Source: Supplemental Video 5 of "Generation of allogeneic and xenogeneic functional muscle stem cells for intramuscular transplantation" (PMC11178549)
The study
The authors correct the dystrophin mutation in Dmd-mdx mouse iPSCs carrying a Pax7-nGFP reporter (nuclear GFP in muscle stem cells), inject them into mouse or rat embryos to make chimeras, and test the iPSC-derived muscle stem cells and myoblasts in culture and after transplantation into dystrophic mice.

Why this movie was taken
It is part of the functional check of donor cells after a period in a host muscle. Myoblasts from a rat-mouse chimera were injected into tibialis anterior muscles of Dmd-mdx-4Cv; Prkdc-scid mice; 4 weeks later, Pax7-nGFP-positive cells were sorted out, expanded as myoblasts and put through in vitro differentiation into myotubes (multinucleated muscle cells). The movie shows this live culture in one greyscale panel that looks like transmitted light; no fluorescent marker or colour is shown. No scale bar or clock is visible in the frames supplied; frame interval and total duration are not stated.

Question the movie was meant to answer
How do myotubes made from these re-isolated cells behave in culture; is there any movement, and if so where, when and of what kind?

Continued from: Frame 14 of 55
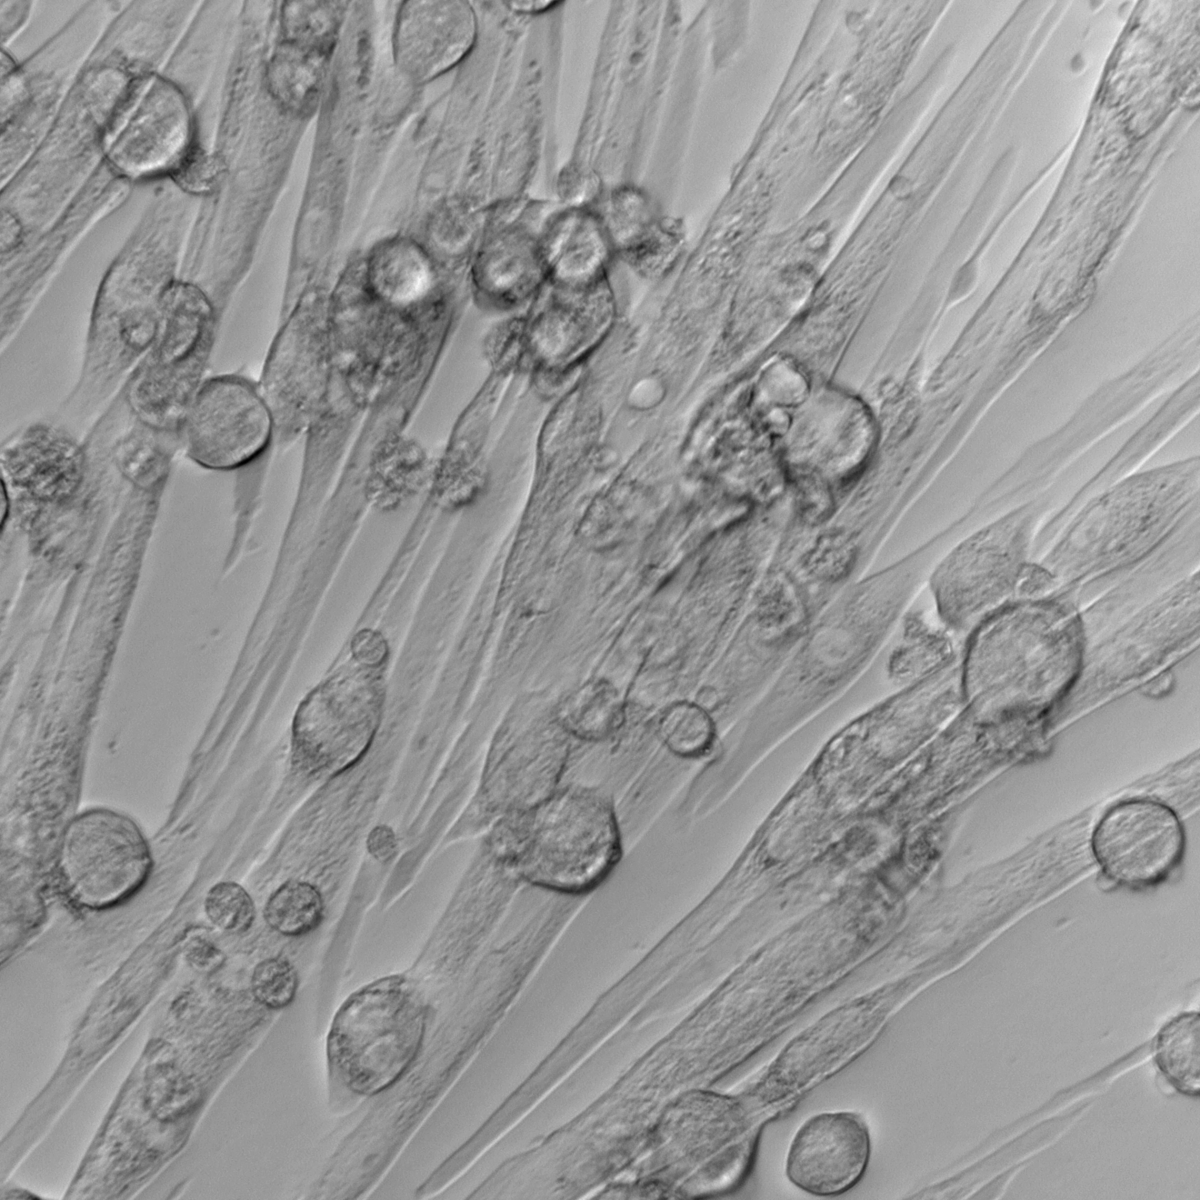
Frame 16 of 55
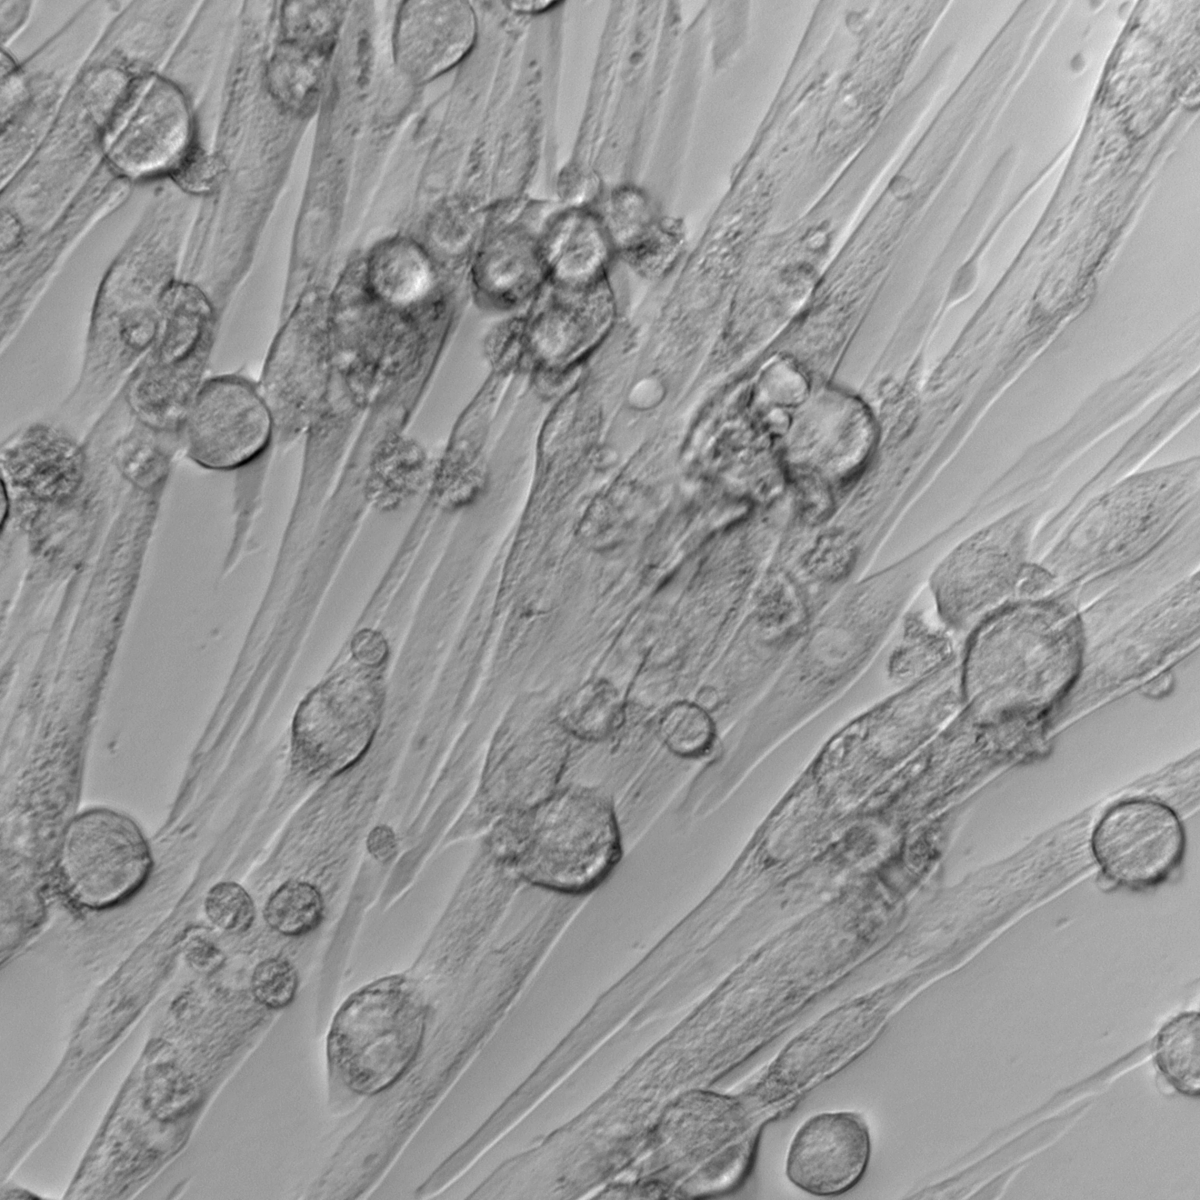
All three active myotubes move in this interval. At frame 15 the broad tube shortens, its granular patch drawn away from the biggest round body, and the third tube, beyond the round-cell cluster, shortens in the same frame while the central tube is relaxed. At frame 16 the roles reverse: the first two have recoiled and the central, debris-laden tube is shortened, its crumpled material blurred and displaced toward the large round body.

The broad tube has now twitched at frames 3, 7, 11 and 15, a steady interval of four frames, while the central tube has been shortened on every even frame. Such regular repetition fits spontaneous electrical pacing of each syncytium better than chance rocking of debris, though the trigger itself is not visible. The tubes return to the same length after each stroke, so their adhesions hold under repeated load.

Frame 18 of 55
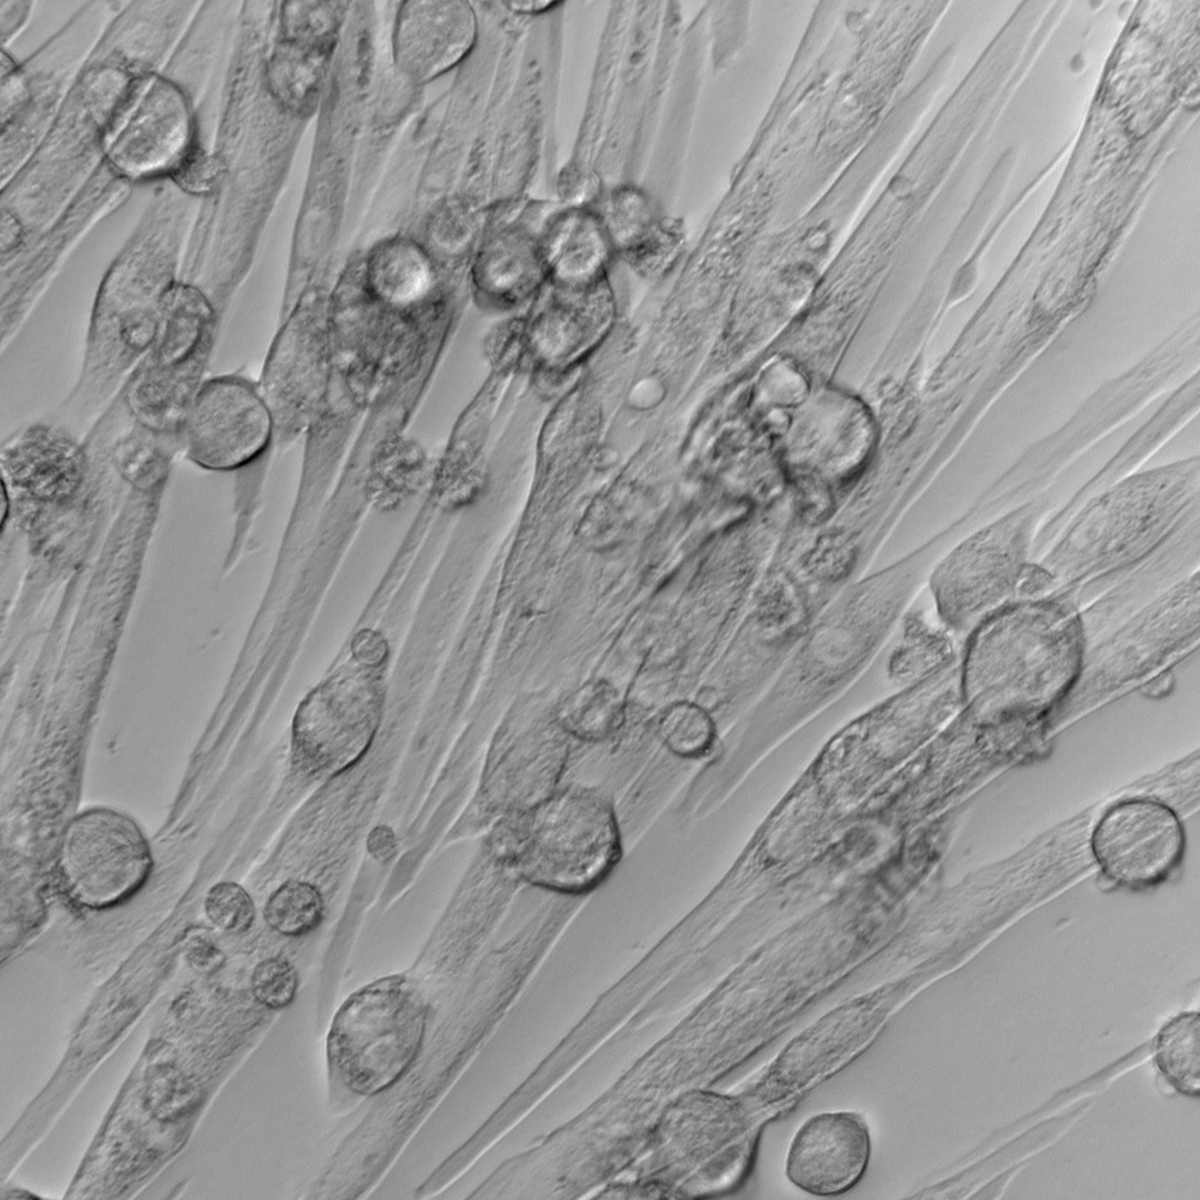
The central, debris-laden myotube relaxes at frame 17 and is shortening again at frame 18, though it is displaced less than in its earlier strokes and strongly blurred. The exposure has probably fallen on the moving part of the cycle rather than its peak, as expected if the beat interval is not exactly two frames and slowly slips against the sampling; a weaker beat is the alternative.

The broad neighbour also begins to move at frame 18: its granular patch softens and shifts slightly away from the biggest round body, in the direction of its previous twitches. The softening is therefore likely the early part of a stroke. The third tube, beyond the round-cell cluster, is relaxed at frame 17 and shortened at frame 18. All three tubes are shortening together here, but they have mostly fired apart, so one coincidence does not show coupling.

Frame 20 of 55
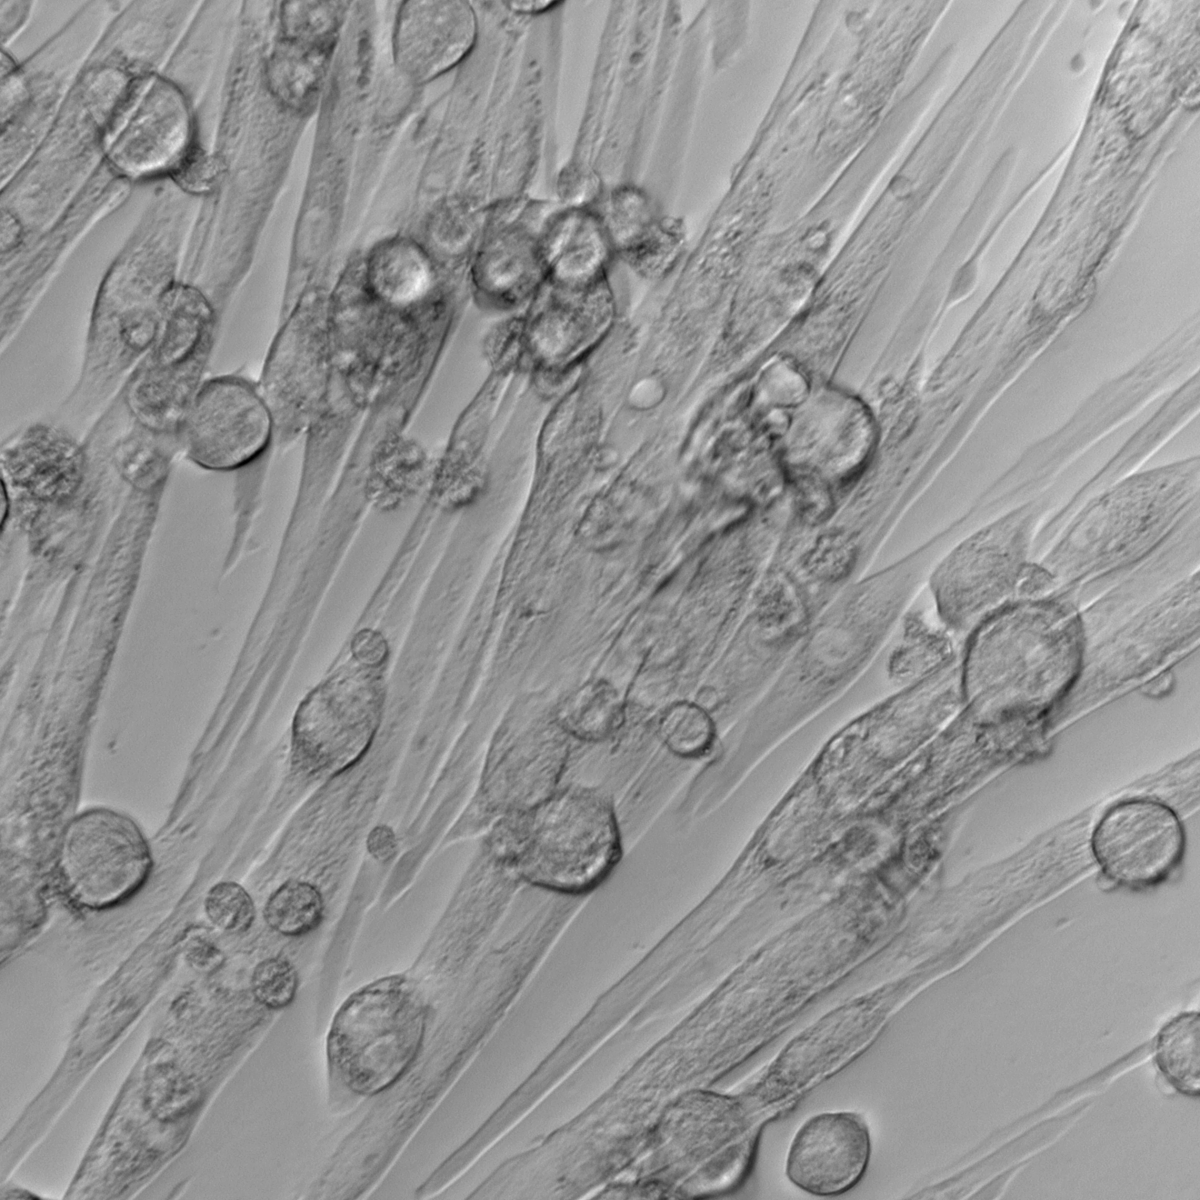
The broad myotube completes a twitch: its granular patch is still displaced away from the biggest round body at frame 19 and is back in its resting place, sharp again, at frame 20. The softening at frame 18 and the displacement at frame 19 are parts of one stroke spread over two exposures.

The central, debris-laden tube is relaxed and crisp at frame 19, then blurred and only slightly displaced toward the large round body at frame 20, again probably caught in mid-stroke. The third tube, beyond the round-cell cluster, is relaxed at frame 19 and fully shortened at frame 20. The angular cell in the round-cell cluster jerks at frame 20 for the third time, eight or nine frames after each previous jerk, so it follows a much slower rhythm of its own.

The biggest round body's stillness does not argue against contraction. The moving segment lies to one side of it, and the tube between them can stretch.

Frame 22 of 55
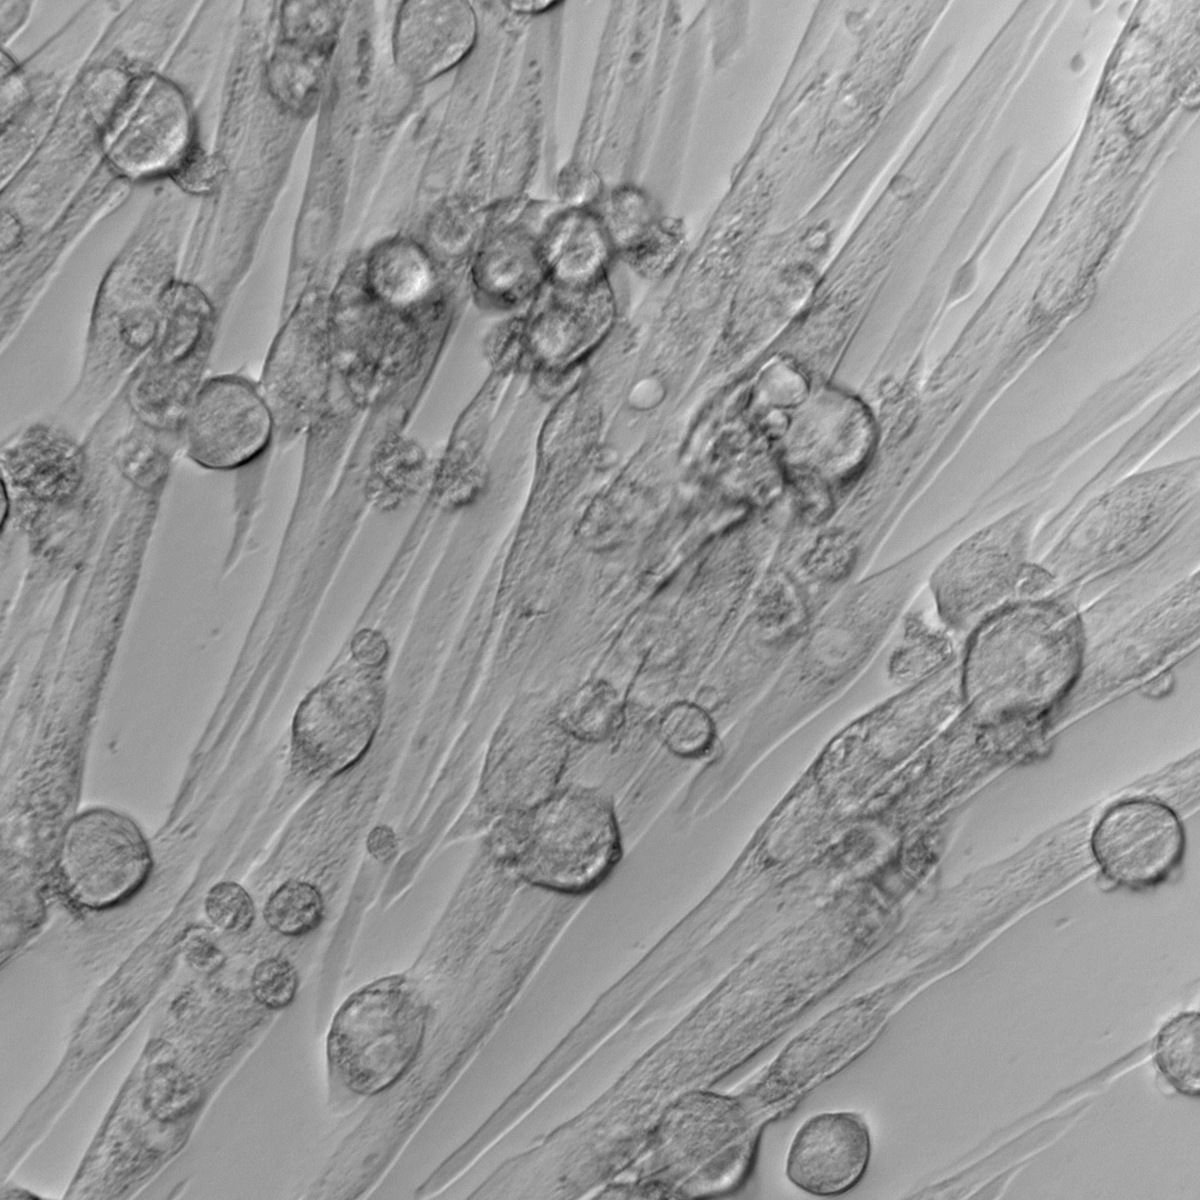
The broad myotube gives a strong twitch at frame 22: its granular patch is pulled away from the biggest round body by about 6% of that body's diameter, while the stretch farther along the tube moves toward it. The previous twitch spanned frames 18 and 19, so the interval is now nearer three and a half frames than four.

The central, debris-laden tube is almost in its resting position at both frames, crisp at frame 21 and blurred at frame 22. Because the blur is confined to this tube, it is probably still beating, with the exposures falling on the way out or back rather than at the peak. A brief weakening of its beat is also possible. The third tube, beyond the round-cell cluster, is relaxed in both frames.

The large stroke in one tube while its neighbours barely shift supports independent pacing of each syncytium.

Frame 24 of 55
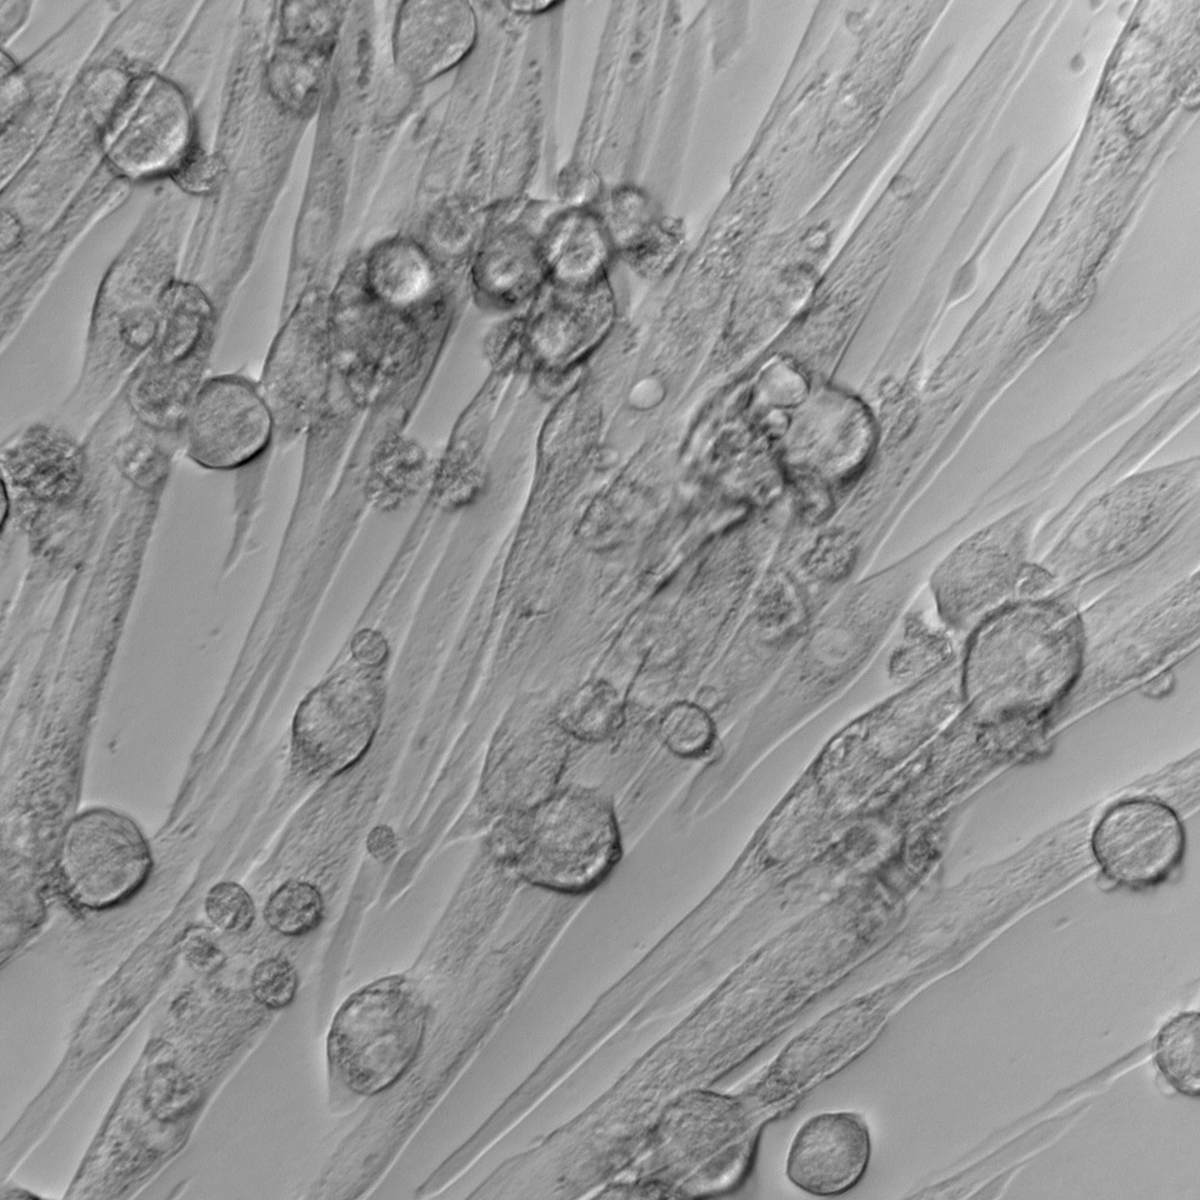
The broad myotube has relaxed after its last twitch. Its granular patch is back in its resting place at frame 23, nearer the biggest round body and crisp, and stays there at frame 24. Its return is the recoil half of a contraction, and the patch moves with the tube rather than darkening on its own.

The central, debris-laden tube lies between its resting and shortened positions and is again blurred at frame 24. This fits a beat whose timing has slipped so that exposures now catch the slopes of each stroke rather than its extremes. The third tube, beyond the round-cell cluster, is partly shortened at frame 23 and relaxed at frame 24.

The broad tube's outer edge and biggest round body hardly shift, as expected if one segment shortens while stiffer attachments and less active stretches hold the rest.

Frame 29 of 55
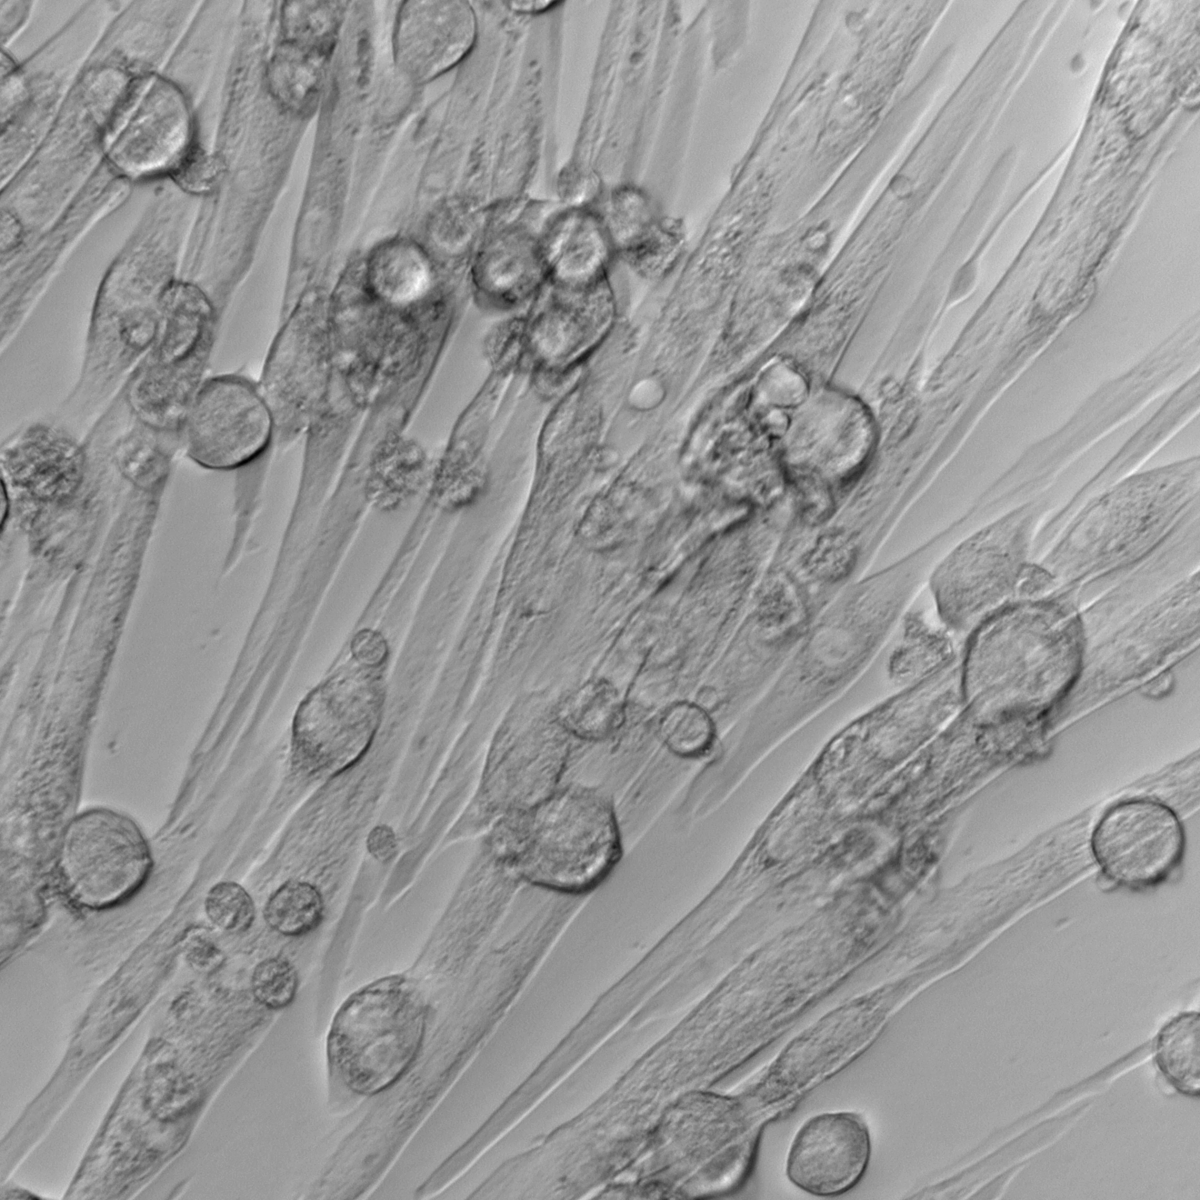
All three myotubes beat through this interval. The broad tube twitches at frame 25, where the patch is blurred and partly displaced, and fully at frame 29; it is back at rest by frame 28. The pale, soft patch at frame 29 is therefore a shortened tube, with the patch pulled away from the biggest round body.

The central, debris-laden tube resumes a clear alternation: relaxed at frames 26 and 28, shortened at frames 27 and 29. Its strokes fell on even frames at first and now fall on odd ones, so its beat has slipped by one frame against the sampling, which means the interval is close to, but not exactly, two frames. The third tube, beyond the round-cell cluster, shortens fully at frame 25 and partly at frame 28.

The lasting cycle of shortening and complete return argues against contracture, detachment or fatigue. Spontaneous calcium release would drive it, but calcium is not reported here. The angular cell in the round-cell cluster stays quiet.

